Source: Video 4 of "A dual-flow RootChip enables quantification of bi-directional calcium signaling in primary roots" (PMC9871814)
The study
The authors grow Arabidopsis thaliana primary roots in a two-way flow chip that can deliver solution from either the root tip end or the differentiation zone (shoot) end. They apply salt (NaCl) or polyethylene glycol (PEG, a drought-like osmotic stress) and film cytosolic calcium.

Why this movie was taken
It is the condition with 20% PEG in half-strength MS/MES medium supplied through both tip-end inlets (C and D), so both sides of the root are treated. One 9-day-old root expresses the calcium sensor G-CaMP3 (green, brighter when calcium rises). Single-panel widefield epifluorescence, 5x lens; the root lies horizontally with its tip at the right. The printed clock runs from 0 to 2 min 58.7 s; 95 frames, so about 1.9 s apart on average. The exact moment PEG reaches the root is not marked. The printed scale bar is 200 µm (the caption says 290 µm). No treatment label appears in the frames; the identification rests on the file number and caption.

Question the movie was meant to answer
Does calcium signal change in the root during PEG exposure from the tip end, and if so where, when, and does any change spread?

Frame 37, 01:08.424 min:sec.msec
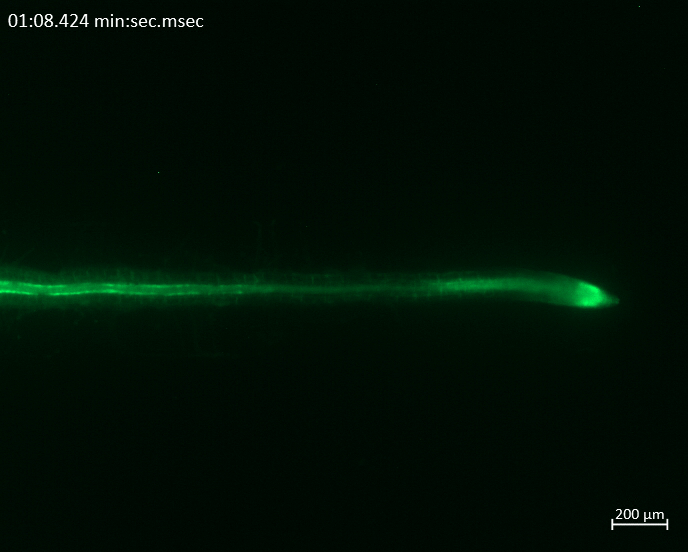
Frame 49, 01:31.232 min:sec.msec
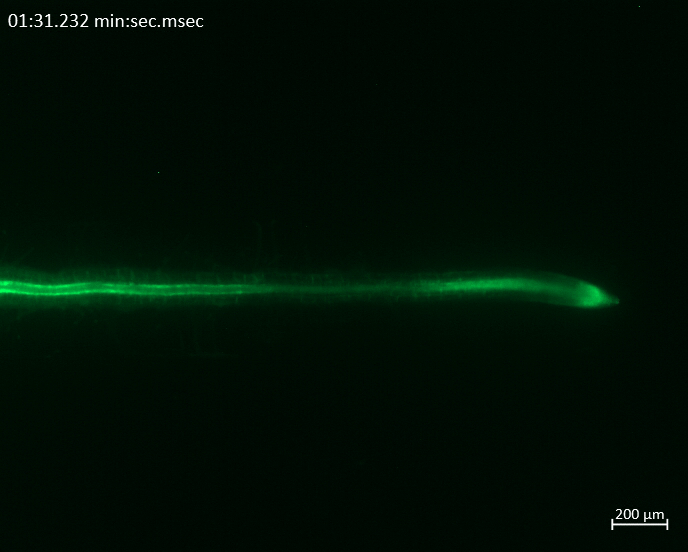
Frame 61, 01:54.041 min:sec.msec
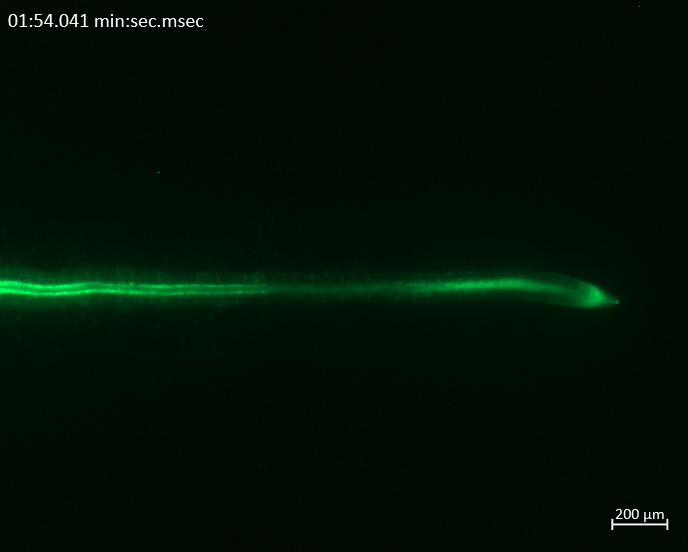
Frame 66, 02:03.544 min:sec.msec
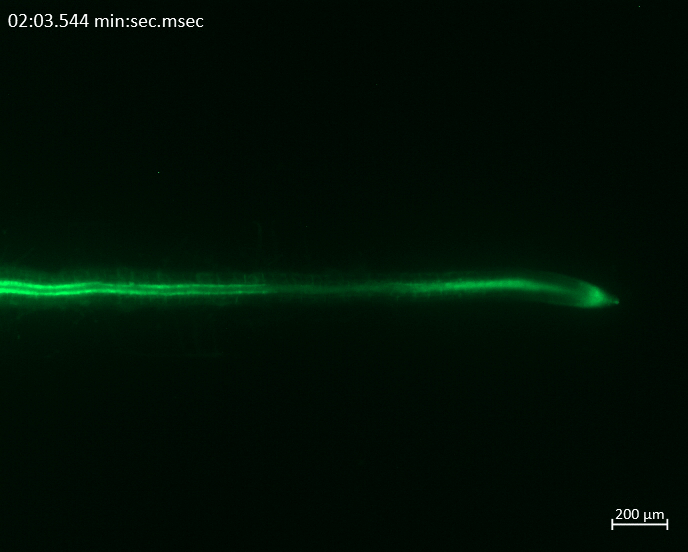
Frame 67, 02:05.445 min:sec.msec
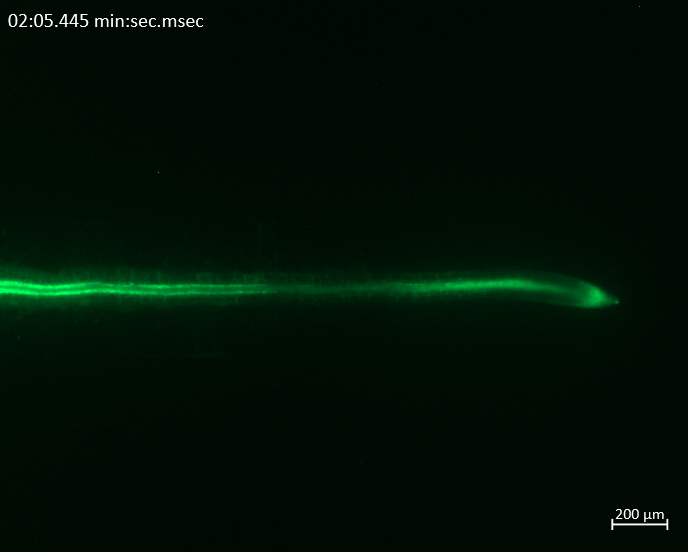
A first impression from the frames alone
A delayed inner response crests over a minute after the surface response, and its crest shifts slowly shootward. Seen: outer layers here brighten from about 10 s and fade, while the central strand climbs from about 50 s, crests near 2 min about 500 µm behind the tip and crests later farther shootward. Earlier notes put the crest shift near 5 µm/s and the creep of the bright end near 2 µm/s. Known: reported root calcium waves under salt travel much faster than this. Inference: inner cells may respond to slow radial water loss graded along the root, to slow relay between stele cells, or to turgor differences set by cell age. A crest that moves because local kinetics differ need not be a propagating signal.

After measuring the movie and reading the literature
Drought-stress calcium rises in root core from mid-zone
In two of two roots given a drought-like solution from the tip end, calcium in the root's core rose first about half a millimetre behind the tip and progressively later toward the shoot and, less evenly, back toward the tip; only one of the two showed a clear wait of about a minute after the outer layers.

No test here separates a travelling signal from cells that simply respond at different times: there is no blocker, tracer or tissue-specific sensor. The timing itself is clear. In this root the outer layers half-rise first about 450 µm behind the tip (11 s), later on both sides, and in the meristem peak at 27-38 s and fade. The central strand then climbs while they fall, cresting at about 115-140 s. The first reader's observation stands.

It is incomplete. After subtracting tissue beside the strand, the inner rise is earliest at about 550 µm (61 s) and later in both directions: 97 s at 350 µm, 125 s at 800 and 139 s at 900, fitted as 4.4 µm/s shootward and 6.6 tipward. Early, half and peak times shift together, so the proposed refuter, equal onset with unequal decay, fails. Drift, focus and saturation do not explain it.

The front is uneven. From 500 to 650 µm it is nearly flat, most delay falls between 650 and 750 µm, and the tipward order is lost below 350 µm.

In the other PEG-from-tip root (V8) the inner focus and the shootward grading repeat (425-450 µm, 5.4 µm/s), so 2 of 2. The tipward limb repeats by half-rise, but two of its four intervals leave direction open. The minute-long lag does not repeat: at V8's focus the inner half-rise is 30 s and the weak flank 27 s, so 1 of 2. With PEG from the shoot end, V6 rises almost together at 300-650 µm and later shootward; V2 has a small patch near 625 µm. NaCl at the tip gives nothing at 250-700 µm, and the control nothing.

The best reading is graded timing: cells near the meristem/elongation border are quickest in the outer layers too, and V6 shows that zone responding as a block. Water loss reaching inner cells at different rates would fit; a slow relay remains possible. A constant radial delay is insufficient, since in V4 lag grows from about 55 to 91 s. Tissue identity is inferred from midline position, and pH is not excluded.

The paper reports a shootward endodermis/cortex signal at 10.5 µm/s here, and states that signals always leave the contact site. Its Fig 6B kymograph shows the widening zone without comment; pooled traces hide the late inner crest. It describes a bidirectional signal only for V6. Delayed inner and biphasic root signatures are known for other stimuli. What remains is a modest new case, resting on two roots.

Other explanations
1) Self-propagating relay along the stele. For: onset, half-rise and peak all shift away from one zone in 2 of 2 PEG-tip roots; V8 shootward is fairly even (5.4 µm/s, 4.8-6.3). Against: plateau and step in V4, near-simultaneous 300-650 µm in V6, non-monotonic tipward order below 350 µm, strand beyond 1300 µm rising independently (t25 45-90 s). No blocker. 30%.
2) Moving PEG front. Against: the paper gives flow of 6.84 mm/s, under 1 s across the field, and a front cannot go both ways. Arrival time and boundary exchange unmeasured. <3%.
3) Surface blur, focus or drift. Against: strand rises while flanks fall in V4; ring subtraction; registration; sharpness. In V8 flank signals are only 7-10 grey levels at 350-850 µm and may contain strand glow. 5%.
4) Sensor concentration, pH, autofluorescence. Against: dF/F 1.7-2.5 with outline 121 vs 118-121 µm at 300-600 µm. No reference dye, so pH is not excluded. 5%.
5) Equal onset, unequal decay (the reader's refuter). Rejected in V4 and V8.
6) Thickness-dependent diffusion. Apparent width 114-121 µm at 300-650 µm at the start does not give the gradient; at 700-900 µm the dim outline makes width unreliable (96-111 early, 111-121 late). Barrier or hydraulic differences remain open.

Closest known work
Nearest is the source, PMC9871814 (opened): same movies; slow shootward inner-tissue PEG signal for V4 and V8, and a bidirectional secondary signal for V6. Left as new: under tip-end PEG the inner rise starts at about 400-550 µm, with graded onset on both sides, at about 4-6 µm/s shootward rather than 10.5-14.2.
PMC7503278 (opened, passages): cell-type GCaMP3 lines; endodermis has slower, lower responses to some stimuli and no NaCl transient. No PEG, no axial onset map.
PMC10286661 (opened, passages): ATP gives a biphasic root signature, apical then partly autonomous sub-apical. Different stimulus and zone.
PMC5585204 (Ast 2017, opened, passages): NaCl transient in lateral root; no inner PEG phase in passages seen.
Choi 2014 and Stanley 2018: known only through the source's text, not opened.

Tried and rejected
Simultaneous onset with different decays (rejected). Surface blur (ring and scaled-flank subtraction keep the order; the flank fit hits its bounds at 825, 875-950 µm and is unreliable there). Drift, focus, clipping (tip-only registration in a check is contaminated by brightness change). Thickness-driven diffusion. First width estimate biased by the bright strand and replaced. A check failed on a code error.
Went against my reading: V8 has no measurable inner-after-outer lag at its focus; V8 tipward intervals at t25 (-4.4 to 13.2) and 15-level (-3.5 to 26.3) cross direction; V6 is near-simultaneous at 300-650 µm; V4 front is a plateau plus step and loses order below 350 µm; no early flank rise at 550-600 µm in V4; V2 only a patch.
Searches 26, 27, 30, 31, 34-36 found no report of a PEG-induced two-sided inner onset, but reach only open PMC titles and abstracts.

